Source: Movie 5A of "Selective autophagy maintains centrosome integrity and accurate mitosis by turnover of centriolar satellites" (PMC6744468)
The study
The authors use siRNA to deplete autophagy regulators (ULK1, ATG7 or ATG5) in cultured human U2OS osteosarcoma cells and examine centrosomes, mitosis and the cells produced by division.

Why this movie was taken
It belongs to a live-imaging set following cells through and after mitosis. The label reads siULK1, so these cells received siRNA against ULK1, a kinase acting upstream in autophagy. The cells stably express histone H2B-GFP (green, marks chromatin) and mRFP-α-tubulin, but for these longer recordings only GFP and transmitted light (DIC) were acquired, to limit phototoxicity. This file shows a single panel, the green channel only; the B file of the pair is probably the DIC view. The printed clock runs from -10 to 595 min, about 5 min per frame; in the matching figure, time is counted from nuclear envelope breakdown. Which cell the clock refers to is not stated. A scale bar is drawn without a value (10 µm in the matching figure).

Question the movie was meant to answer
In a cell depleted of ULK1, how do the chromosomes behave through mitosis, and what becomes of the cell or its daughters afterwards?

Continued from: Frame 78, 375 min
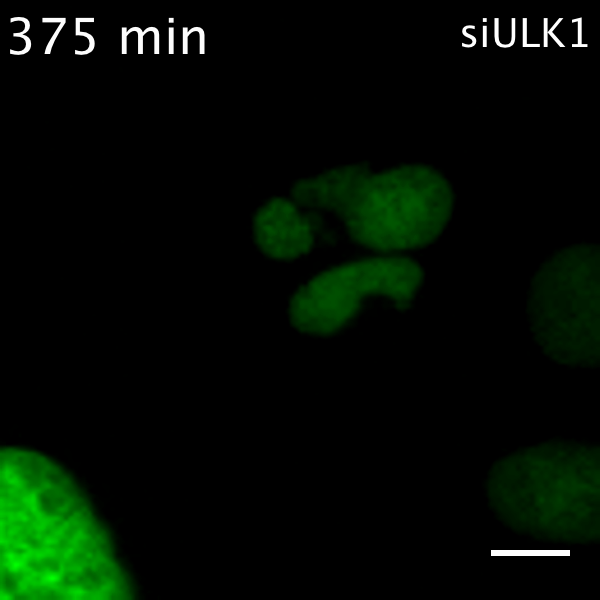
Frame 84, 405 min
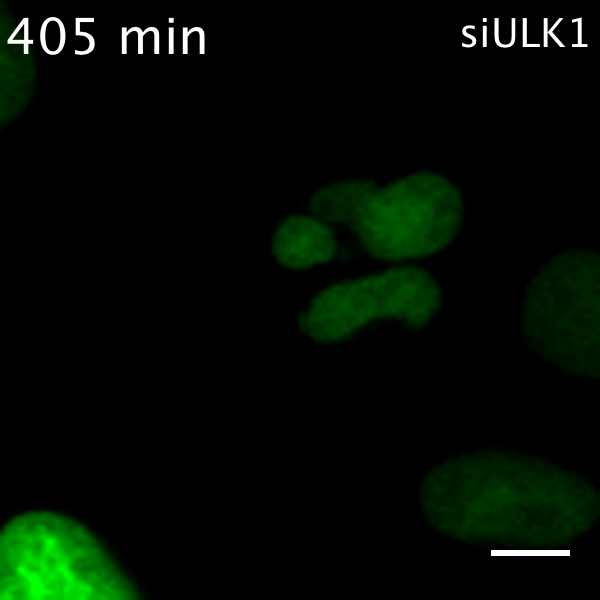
The cell, or its closely packed daughters, stays in interphase with the same three unequal nuclei, now 220 min after anaphase began. None fuses, divides again or breaks apart, and their chromatin stays diffuse, so this looks like a stable outcome of the faulty mitosis.

The nuclei mainly shift and relax. In the last five minutes all three move the same way, the small one furthest at about 3 µm, while the lower interphase neighbour slides the opposite way, which argues against stage drift. Moving together fits a shared cytoplasm, but attached daughters could do this too. The bean-shaped nucleus's narrow hook has broadened into a rounded end and its arch is shallower, so the earlier bending was probably reversible deformation by cytoskeletal forces.

The faint patch between the small and large nuclei is still present at 400 and 405 min, though dimmer. It lies in the gap, clear of the small nucleus's main outline, so it has probably shifted partly out of focus; strand and micronucleus remain unresolved.

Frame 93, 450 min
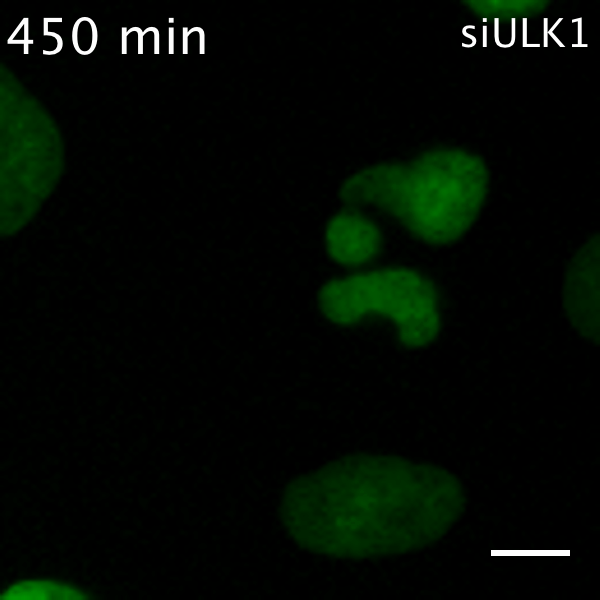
The cell, or its closely packed daughters, remains in interphase with three unequal nuclei about 265 min after anaphase began, and forces inside it are still reshaping and rearranging them. The bean-shaped nucleus bends again: from 435 min one end turns sharply, and by 450 min it forms a hook around a deep notch. This return after the earlier relaxation supports reversible deformation rather than a fixed shape. Microtubules around a centrosome could indent it, but without tubulin that is a guess.

The small nucleus moves about 6 µm, tucking between the bean-shaped nucleus and the large nucleus's thinner lobe, which narrows into a tapering tail. The large nucleus's main body moves away from the bean-shaped one, so they are not rigidly linked. The cluster stays together as the lower interphase neighbour slides some 17 µm past. In the paired transmitted-light view, however, a cleft is starting to cut in between the bean-shaped nucleus and the other two by 450 min, the first clear hint that they occupy separate compartments.

The faint patch is visible at 410 to 425 min, but it now lies nearer the large nucleus, in the notch below its thin lobe, and is lost by 440 min. It may have merged with the lobe's outline or moved out of focus.

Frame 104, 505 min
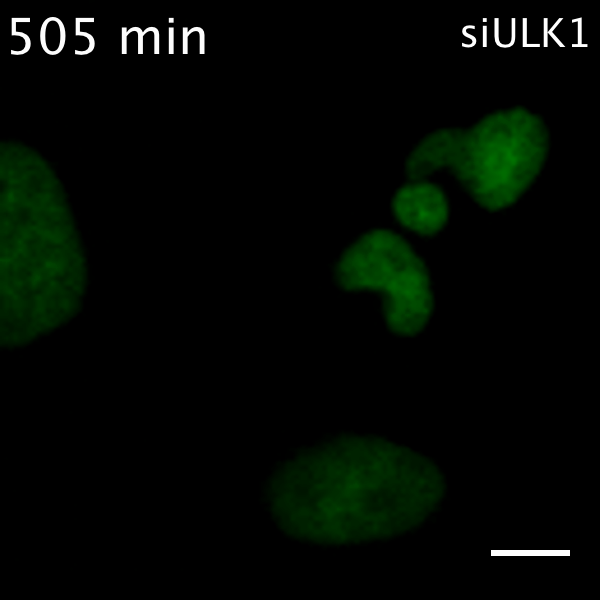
The daughters are probably being drawn apart: their three interphase nuclei change from a cluster into a chain, 320 min after anaphase began. The paired transmitted-light view shows a waist deepening between the bean-shaped nucleus and the other two, clear by 485 min, so the chain is best read as two compartments, one with the bean-shaped nucleus and one with both the small and the large nucleus. A narrow cytoplasmic link between them is not excluded.

The small and large nuclei travel about 9 µm in the same direction, the small one mostly by 470 min, while the bean-shaped nucleus moves only about 3 µm. That agrees with the first two sharing a cytoplasm and the third moving separately. The small nucleus stays at the tip of the large one's thin, dim lobe, where faint signal intermittently fills the gap. A chromatin tether left from faulty segregation could couple them, though a shared cytoskeleton would do the same.

The bean-shaped nucleus turns and shortens, becoming kidney-shaped with two broad lobes. Its notch persists, so local cytoskeletal pressure, perhaps around a centrosome, remains possible. Its chromatin, like that of the other two, shows no condensation.

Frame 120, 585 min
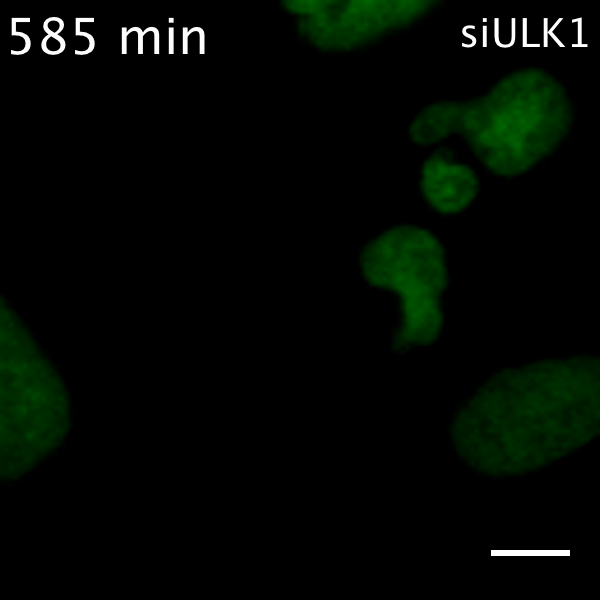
The daughters keep three separate interphase nuclei 400 min after anaphase began, so the unequal partition has lasted nearly to the movie's end. Their chromatin stays diffuse, with no sign of fusion, breakage or a new mitosis, and the shares of H2B-GFP in the small, large and bean-shaped nuclei are unchanged at about 14, 50 and 36%.

The large and small nuclei again travel together, each about 5 µm, while the bean-shaped one moves about 2 µm. Faint signal links the small nucleus to the large one's thin lobe at 520 and 545 min, but by 585 min the small nucleus has left the lobe's tip and points a short, dim beak into the notch beside the main body. A fixed tether at that tip is now less likely; the beak could be drawn-out chromatin or a micronucleus.

The bean-shaped nucleus straightens by 520 min, bends again by 545 min, then forms a broad head and narrow tail, supporting reversible cytoskeletal deformation. In the paired transmitted-light view the waist beside it persists, with bright edges meeting or nearly meeting across it at 520 to 550 min. Two daughters, one binucleate and one with the bean-shaped nucleus, are therefore more likely than one cell with three nuclei, though a thin bridge could remain.

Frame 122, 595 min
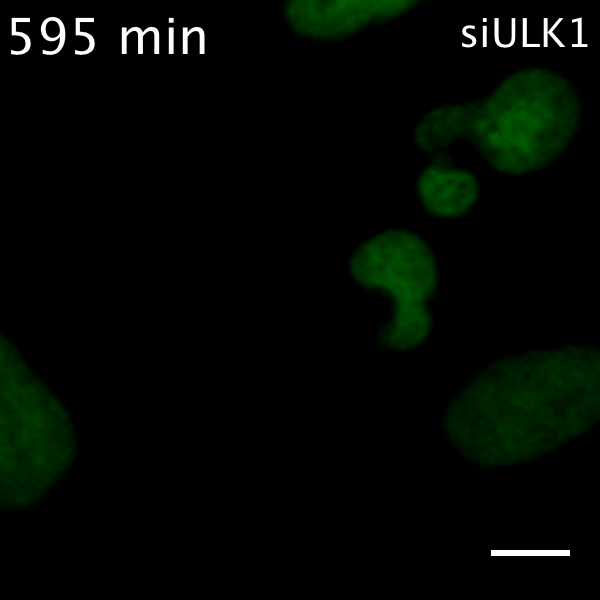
The daughters end the record in interphase with three unequal nuclei, 410 min after anaphase began. The large and bean-shaped nuclei drift about 1 µm each in opposite directions, slightly stretching the chain. As the small nucleus lags behind the large one, its dim beak becomes a faint patch spanning the gap to the thin lobe's tip. This return of the link weakens my argument at 585 min against a tether there; a chromatin strand or a micronucleus would still fit.

The bean-shaped nucleus narrows between its head and tail from 590 min without separating, probably squeezed by the cytoskeleton.

Overall, this siULK1 cell spent about three hours in mitosis, about twice as long as the study's Movie 4A control, then partitioned its chromatin unequally into three nuclei, best explained by a multipolar anaphase. With the transmitted-light view, its cytokinesis appears partial: the small and large nuclei share one compartment, and a narrow waist separates the bean-shaped one. Extra centrosomes are a plausible cause, but the poles, a remaining bridge between the daughters and dependence on ULK1 cannot be established from this one cell.

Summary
In this U2OS cell, H2B-GFP follows chromatin as the spindle captures, aligns and separates chromosomes; the spindle assembly checkpoint normally holds anaphase until kinetochores attach. The cell appeared to enter prometaphase around 0–15 min, then spent about three hours before anaphase. Its chromosomes formed three-cornered, banded and beaded arrangements, drew into one narrow plate by 145–150 min, then looked broad and looped by 175 min. The plate's repeated turning suggests that the spindle rotated or tilted. At 185 min the chromatin parted into unequal masses, while the paired transmitted-light view (Movie 5B) shows the cell pinching into three lobes. The lobes blebbed, and by 205 min most of the cell had rounded up again, leaving the smallest chromatin set in a side fragment that rejoined by 225–230 min. The groups swelled and smoothed by 250 min, consistent with decondensation and nuclear envelope re-formation. As the last tall lobe flattened, a third nucleus came into focus by 335–340 min. Three unequal, misshapen nuclei, holding about 14, 50 and 36% of the H2B-GFP signal, then persisted to 595 min without lasting fusion, breakage or another mitosis. Neighbouring nuclei moved but showed no mitosis while in view.

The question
The movie answers this largely for chromosomes and, with its transmitted-light pair, partly for fate. Chromosome behaviour is fairly clear: a prolonged, unsettled pre-anaphase period (15–180 min), unequal separation (185–205 min) and abnormal nuclei afterwards (250–595 min). The study's control cells began anaphase at about 50 min (Movie 1A) and 90 min (Movie 4A), so times up to 75 min here were not unusual but 185 min is long; an ATG7-depleted cell (Movie 6A) stayed condensed to at least 230 min. Three nuclei and three lobes at division make multipolar anaphase the best explanation, although the third set was only a haze during separation. Cytokinesis was probably partial: the small and large nuclei lie in one compartment, and a waist that deepens from 450 min separates the bean-shaped nucleus, giving most likely a binucleate and a mononucleate daughter. A thin bridge cannot be excluded. In other cancer cells, 40–67% of multipolar segregations ended in failed cytokinesis (PMC2719800). Poles are unseen, and one cell cannot link the outcome to ULK1 loss.

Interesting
1. The plate turned and changed shape repeatedly during the arrest. Extra poles may have clustered temporarily, or weak cortical anchoring may have let a bipolar spindle roll. I am confident of the reorientation, but not of its cause. Low-light three-dimensional imaging of centrin and tubulin, with control siRNA and siRNA-resistant ULK1 rescue, would test this.

2. Faint chromatin repeatedly appeared between the small and large nuclei: a bead joining them at 260 min, a patch from 340 to 425 min, and links to the large one's thin lobe at 520, 545 and 595 min. It could be a strand from faulty segregation or a micronucleus; confidence is low to moderate. Correlative fixation with PICH/BAF, lamin and centromere staining, or electron microscopy, could distinguish them, and laser cutting could test mechanical coupling.

3. The bean-shaped nucleus bent, relaxed and bent again (375–595 min). Cytoskeletal forces may be shaping a compliant envelope. I am confident of the deformation, less so that force drives it. Imaging lamin A/C, microtubules and actin while acutely inhibiting microtubules, dynein or myosin would test this.

